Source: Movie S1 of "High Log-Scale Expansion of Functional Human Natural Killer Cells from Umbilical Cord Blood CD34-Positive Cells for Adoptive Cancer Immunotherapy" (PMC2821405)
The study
The authors grow NK cells outside the body from CD34-positive stem and progenitor cells of human umbilical cord blood, using cytokines and several culture media, then examine the cells' surface receptors and test how they respond to leukaemia and melanoma cells.

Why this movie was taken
It is a live-imaging companion to the tests against solid tumour cells. NK cells were added to a layer of FM3, a human melanoma cell line that grows attached to the dish, at one NK cell per tumour cell. The caption identifies the NK cells as the bright spots. There is one panel of greyscale transmitted-light contrast images from an inverted microscope at 37°C; no fluorescent marker is described. Images were taken at 1 per minute; the file has 60 frames, with no printed clock or scale bar. There is no control panel without NK cells. The culture medium used for this NK cell batch is not stated.

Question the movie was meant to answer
How do the NK cells and the FM3 melanoma layer behave over time when cultured together?

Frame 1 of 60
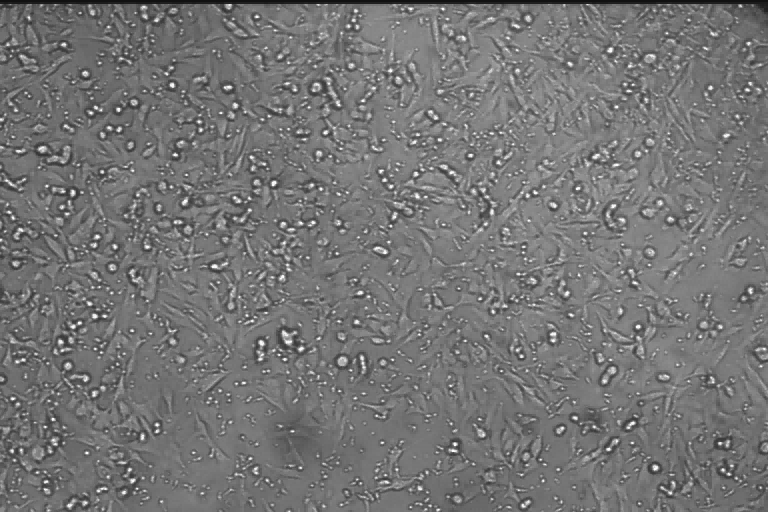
Two human cell populations share this dish: FM3 melanoma cells anchored to the bottom, and cord-blood-derived NK cells settled among and on top of them. Most melanoma cells are still spread and spindle-shaped, held flat by adhesions and a tensed actin cytoskeleton; they form streams with bare gaps between them, so the layer is not fully confluent. The NK cells are the small, bright spots: compact round cells refract light strongly, while flat cells give little contrast. Many already lie against melanoma cells, singly or in small clusters, but touching does not show that a killing synapse has formed.

From other work, an NK cell crawls over a target and weighs activating signals (NKG2D, DNAM-1, natural cytotoxicity receptors) against inhibition by HLA class I. If activation wins, it polarises its granules and releases perforin and granzymes; adherent targets then typically retract, round up and bleb, over minutes to hours.

Some larger bright, rounded cells are already present. They are probably melanoma cells that are dividing, poorly attached or already injured, and a single frame cannot separate these. They set the baseline: the test is whether spread cells now round up where NK cells gather, though without an NK-free control, cause will remain inferred.

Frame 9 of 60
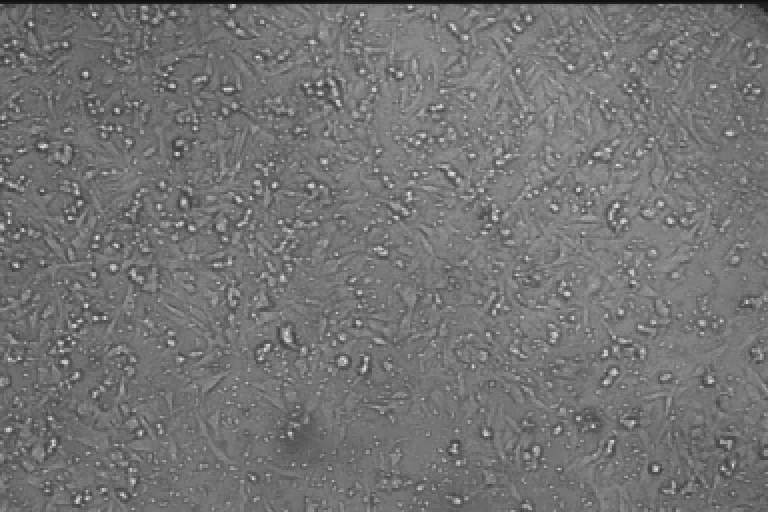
Over these eight minutes the NK cells are mostly searching and making contact, while the melanoma layer largely holds. Small bright cells change position between frames and regroup, and a cluster beside already rounded cells gains members. Such shifts fit actin-driven crawling with pauses at contacts, though loosely attached cells can also drift or settle together. NK cells probably read target ligands during these pauses, but granule release cannot be seen here.

At least one FM3 cell seems to give way early. In a sparse part of the layer below centre, a thin spindle process with small bright cells at both ends is still extended at frame 4; at frame 5 it is gone and a compact bright body about a third of its length sits along its line. Abrupt loss of adhesion, with cortical contraction, is the likely reading, although a cell arriving there could add to the picture.

Most other FM3 cells that can be followed remain spindle-shaped, so their adhesions and cytoskeleton appear intact, and many large round cells from the start persist. There is no clear wave of new rounding, which is unsurprising this early because target collapse lags behind contact. The fading of many tiny spots by the second frame reflects lost image sharpness and should not be read as NK cells disappearing.

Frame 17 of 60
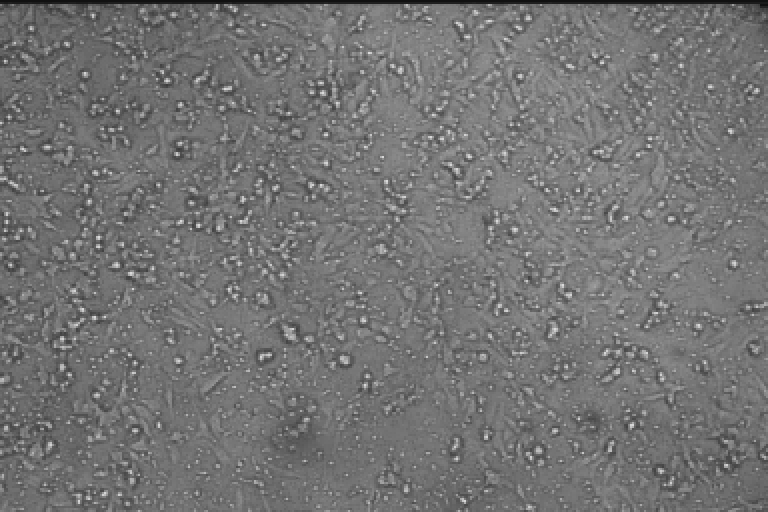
The melanoma layer has begun to give way: FM3 cells are losing their spread shape and bare substrate is opening between them. On the left, a fan of long spindle cells beside NK clusters is intact at the start, shortens into compact, brighter bodies by about frame 13, and is largely broken up by frame 17, while gaps nearby widen. The change builds over successive frames, so it is not a focus effect. It is also patchy: spindle streams persist elsewhere, notably at upper right.

Such retraction means that adhesions are releasing while actomyosin pulls the cell inward. In other NK-target pairs, perforin lets granzymes in, and caspase-activated ROCK1 then drives contraction and blebbing. That probably applies here, and the proximity of NK cells fits, but neither granule release nor membrane rupture is visible. Retraction alone does not prove death, and without an NK-free control, culture or imaging stress remains possible.

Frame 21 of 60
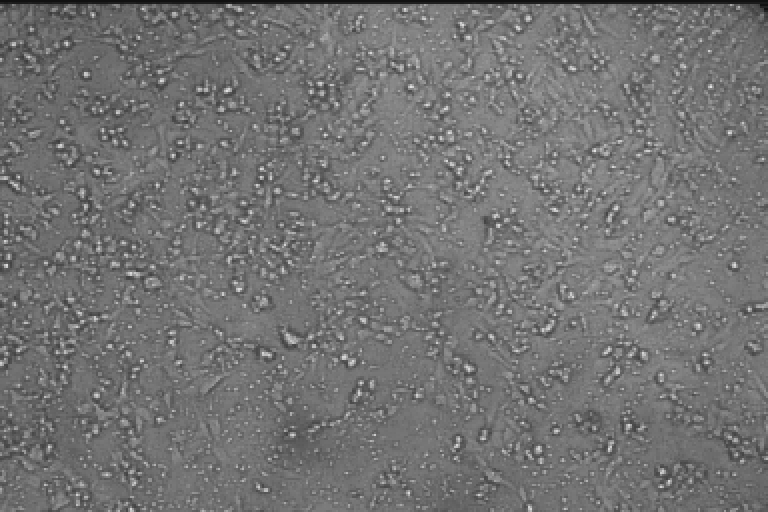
Melanoma retraction continues patchily over these four minutes, while the NK cells keep regrouping. In the left-centre region, the remaining spindle stream thins and the bare substrate beside it widens. Next to a group of small bright cells, a larger, pale rounded body emerges around frames 19 to 20 and persists. It is probably an FM3 cell that has lost its adhesions and pulled inward, or swollen through membrane damage; this resolution cannot separate the two.

NK-sized cells also change their arrangement: some form a string across the sparse lower-centre area, and a loose chain at lower right draws into a tight cluster. Crawling along melanoma processes or gathering on a shared target would explain this, but a contracting layer could also carry attached cells together.

An isolated flat FM3 cell surrounded by bright spots barely changes, and the upper-right streams still hold. Proximity alone therefore does not bring quick collapse; targets probably differ in ligands, HLA class I or time since effective contact.

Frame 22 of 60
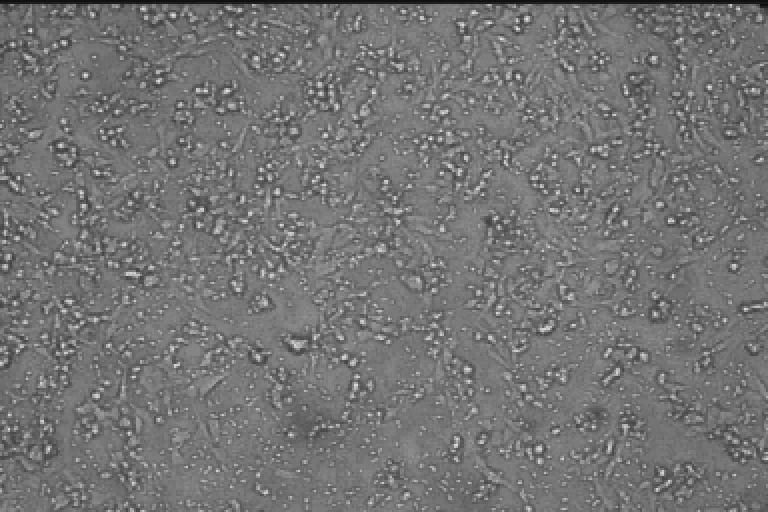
FM3 melanoma cells in the right-hand streams still mostly hold their adhesions, but the co-culture has moved on by more than one usual step. Long flat cells remain between the NK clusters, while parts of the streams look thinner and more interrupted than in the previous frame. Cells and clumps shift about twice as far, on average, as in the intervals just before, and the illumination and focus change at the same moment, so imaging was probably interrupted and reset here. More than a minute may have passed, and the apparent jump should not be read as a sudden burst of killing.

Two larger rounded bodies within the streams are not new collapses: both have been round since the start. They are probably melanoma cells that were dividing, poorly attached or already injured, and their persistence shows that rounding alone does not lead quickly to disintegration.

Small bright cells, probably NK cells, shift by short distances, and an elongated group at lower right becomes more compact. Crawling and re-forming contacts would explain this, though a retracting target could also drag its attached partners. The sharper focus makes more spots and edges visible without showing that new NK cells have arrived.

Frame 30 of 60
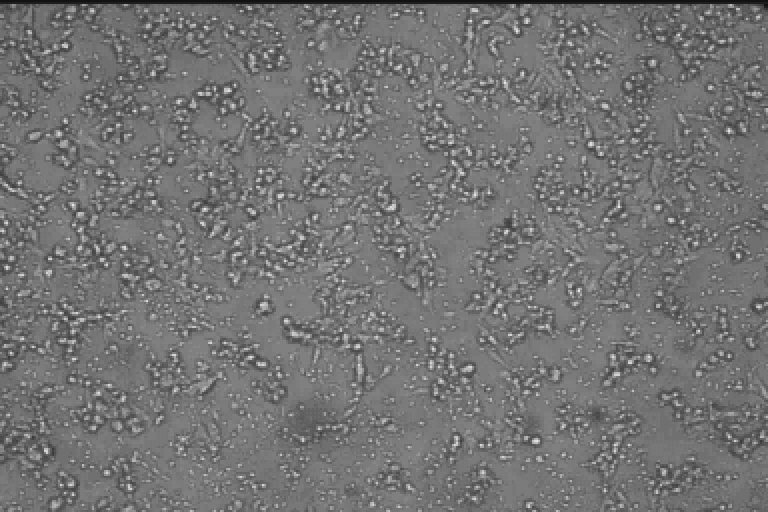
The co-culture is condensing: the FM3 melanoma layer pulls into cords and clumps, with broad stretches of bare substrate between them. In the centre, a fan of flat spindle cells thins, and by frames 29 to 30 much of it is replaced by a compact oblique strand of rounded cells. Below it, scattered cells and processes also gather into a continuous chain. The faint flat cells clear abruptly at frame 25 partly because the video refreshes its picture there, so their exact moment of loss is uncertain.

The melanoma cells are probably releasing substrate adhesions faster than they lose contact with one another, so actomyosin contraction draws neighbours and attached NK cells together. NK cells crowding onto shared targets would add to the clumping, and at this resolution they cannot be reliably told from small, rounded melanoma cells.

The isolated flat cell at lower left, which had stayed spread among bright spots, starts to retract. It withdraws its long process and loses roughly a third of its extended length between frames 28 and 29, while a cluster forms against it. This suggests delayed rather than absent susceptibility. Some spindle cells persist at upper right. The spreading retraction fits cumulative NK attack, but death is still not shown directly.

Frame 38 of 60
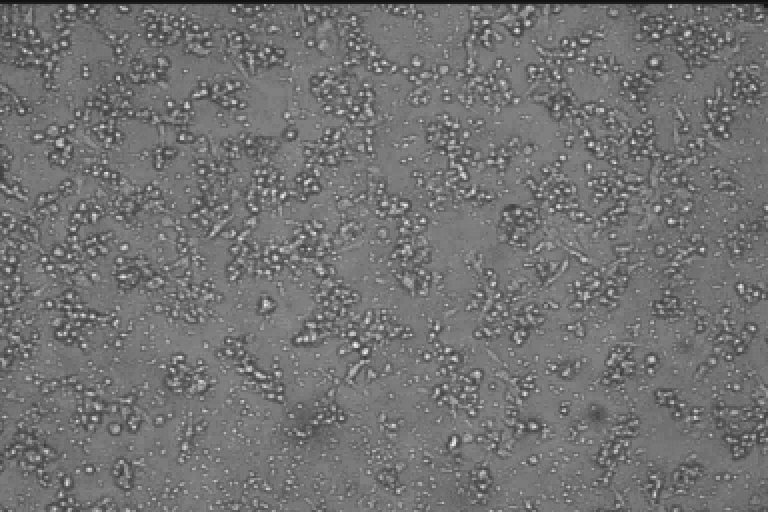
The FM3 melanoma layer is passing from cords into separate, grape-like clumps, so retraction is now close to layer-wide. In the centre, the oblique strand and the cells above it gather into one thicker mass, while the long process below shortens around frames 33 to 34. Right of centre, loosely arranged cells close into a compact ball by frame 33 and stay that way to frame 38. The upper-right spindle streams, the longest holdouts, are mostly replaced by rounded clusters. At lower left, the late-responding flat cell continues to pull in: it is a short, brighter body by frames 31 to 33 and becomes part of the edge of a tight cluster by frame 38. Its gradual incorporation shows a spread cell contracting into a clump instead of simply disappearing.

Melanoma cells have probably lost most substrate adhesion but still stick to neighbours and NK cells, so contractile tension gathers them into aggregates. A few spindle cells persist at clump edges, perhaps less susceptible or not yet effectively engaged. Many small spots remain dispersed over bare substrate; they may be unattached NK cells or cell fragments. NK attack remains the likely driver, but lysis is not directly visible.

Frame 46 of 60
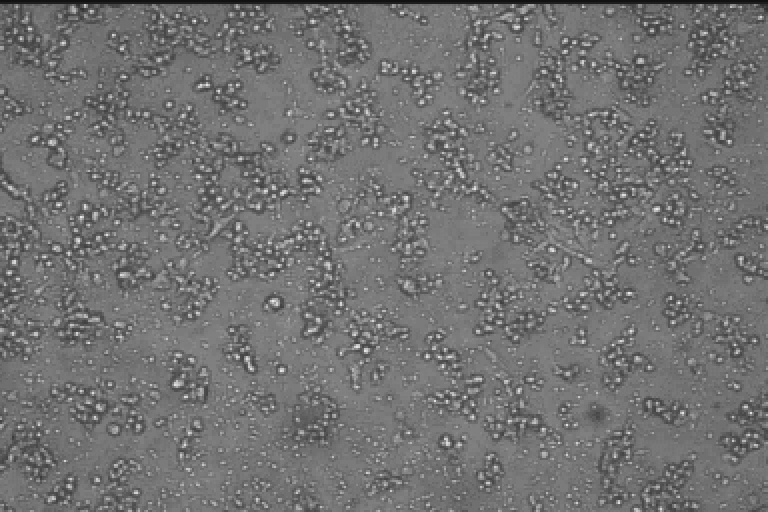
The co-culture has moved from wholesale retraction to remodelling of its clumps: with few spread FM3 cells left to collapse, links between aggregates break and new ones form. At upper left, a chain joining two clumps thins and parts by about frame 45. In the centre, the thick mass divides; one part forms a column continuous with the strand above, while the rest stays as a separate group. Residual contraction, weakening adhesions and NK cells crawling between targets could all contribute.

Below left of centre, an isolated bright body shifts by about its own width between frames 38 and 46, so it is at most weakly anchored. Its outline fluctuates without a lasting change, and a smaller body lies against it by frames 45 to 46, perhaps an NK cell. Yet a spindle cell within the left-centre clumps stays extended throughout, as do a few right of centre, so some melanoma cells remain anchored despite crowded neighbours.

The compact ball right of centre loosens by frame 46, so clumping is dynamic and cells can leave or rearrange after joining. Lysis remains inferred.

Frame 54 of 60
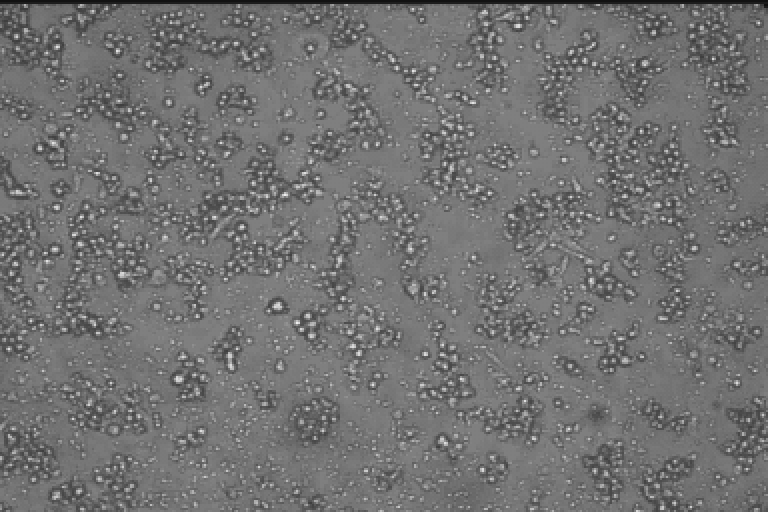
The co-culture is now sorting its cells into tighter aggregates by breaking some bridges and reinforcing others. In the left-centre region, clumped cells surround a small bare patch at first. The side nearest the left edge loosens around frames 49 to 51 and breaks into small groups, while the opposite side draws into a dense oblique band. Below it, the strand parts from the central column by about frame 53. Near the bottom, a loose ring of cells fills into a compact disc. Contractile melanoma cells and crawling NK cells probably share this work.

The spindle cell beneath the band stays extended, and another elongated cell becomes visible in the strand below. It was probably uncovered as neighbours moved, though re-spreading is possible. A bright spot with a pale ring near the upper centre is probably an out-of-focus object above the layer, so it is not evidence of a swollen, dying cell.

The isolated body below left of centre keeps a similar size, with the smaller body still against it. It neither spreads nor breaks up, so a rounded or weakly attached cell here need not lyse within minutes.

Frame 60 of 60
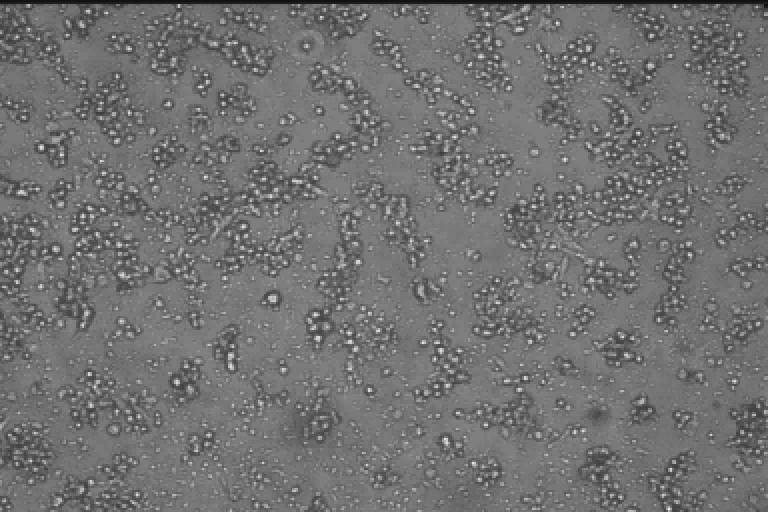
The co-culture ends still remodelling, with no return to a spread melanoma layer. Rounded FM3 and NK cells, hard to tell apart here, thicken an existing bridge between clumps at upper left into one arc, while those right of centre join into a continuous band. A loose row near the left edge contracts into a compact column by frame 56, while the bottom disc loses its round outline. Clump features now shift about half again as far per frame as around frame 30, without a shared drift. Cells with weakened anchorage are probably easier to pull, so residual contractility and NK crawling would explain both gains and losses.

The spindle cell beneath the left-centre band stays extended to the end, and at least two long cells right of centre also persist beside crowded clumps, so some FM3 cells keep their adhesions. The isolated body below left of centre shifts again, with its small neighbour, but stays compact and intact.

Across the movie, melanoma cells progressively detach and cluster with NK cells; NK killing is the likely cause, but unproven here.

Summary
Cord-blood NK cells and adherent FM3 melanoma cells start intermixed, with most melanoma cells spread and spindle-shaped (frame 1, 0 min). For about eight minutes the small bright cells, mainly NK cells, shift and regroup while the layer largely holds, although one thin spindle process appears to collapse between frames 4 and 5. By frame 17 (16 min) melanoma cells retract in patches, probably as adhesions release under actomyosin tension. Imaging was probably interrupted between frames 21 and 22, so later nominal times may be too short. By frame 30 (29 min) the layer has condensed into cords and clumps separated by bare substrate, and by frame 38 (37 min) retraction is nearly layer-wide, including most of the upper-right streams that held longest. From frame 46 (45 min) to frame 60 (59 min) the aggregates break and re-form links and become more mobile, while a few spindle cells stay anchored. In other systems, NK cells weigh activating against inhibitory ligands, then kill through perforin and granzymes or through Fas ligand, and caspase-cleaved ROCK1 drives contraction and blebbing [PMC11139034]. One of these routes probably underlies the collapse here, but its molecular steps are not visible.

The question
Partly answered. NK cells move among the melanoma cells and gather in clusters, while the FM3 layer goes from spread (frames 1 to 9) through patchy retraction (frames 17 to 22) to cords (frame 30) and separate clumps (frames 38 to 60), without re-forming a spread layer. The movie shows this joint behaviour clearly. It does not show that NK cells caused it or that the melanoma cells died: there is no NK-free control or death marker, and rounded melanoma cells become hard to tell from NK cells. The delay after contact and the patchy onset fit NK killing, but culture or imaging stress remains possible. Primary blood NK cells killed adherent bone-cancer cells over many hours [PMC5216932], so so rapid a collapse at one NK cell per target would need unusually active NK cells, a longer true exposure, or another contributor.

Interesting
1. A few FM3 cells stay extended beside crowded clumps, notably the left-centre spindle cell and two right of centre, to frame 60. They may resist NK cells through high HLA class I or few activating ligands, or may not yet be engaged. Persistence is fairly certain; the reason is a guess. Test: stain survivors for HLA and NKG2D ligands, and block HLA class I.

2. The layer collapses into linked, remodelling clumps instead of scattered single cells, and clump features shift about half again as far per frame at the end as around frame 30. Melanoma cell-cell adhesion, or LFA-1/ICAM-1 binding involving NK cells, could hold the clumps together while lost substrate anchorage lets them move. Clumping is certain; its cell composition is not. Test: label both populations separately, and block LFA-1 or cadherins.

3. FM3 cells respond at very different times. A thin process appears to collapse within one frame early on, whereas an isolated flat cell at lower left stays spread among bright spots until it withdraws between frames 28 and 31 and joins a cluster by frame 38. In other NK-target pairs, granzyme killing is switch-like after one sustained contact, while Fas ligand acts slowly through repeated brief contacts [PMC5216932]; either could spread out the onset. The delayed retraction is fairly certain, the cause a guess. Test: granzyme B and caspase-8 reporters in FM3 cells, with and without NK cells.

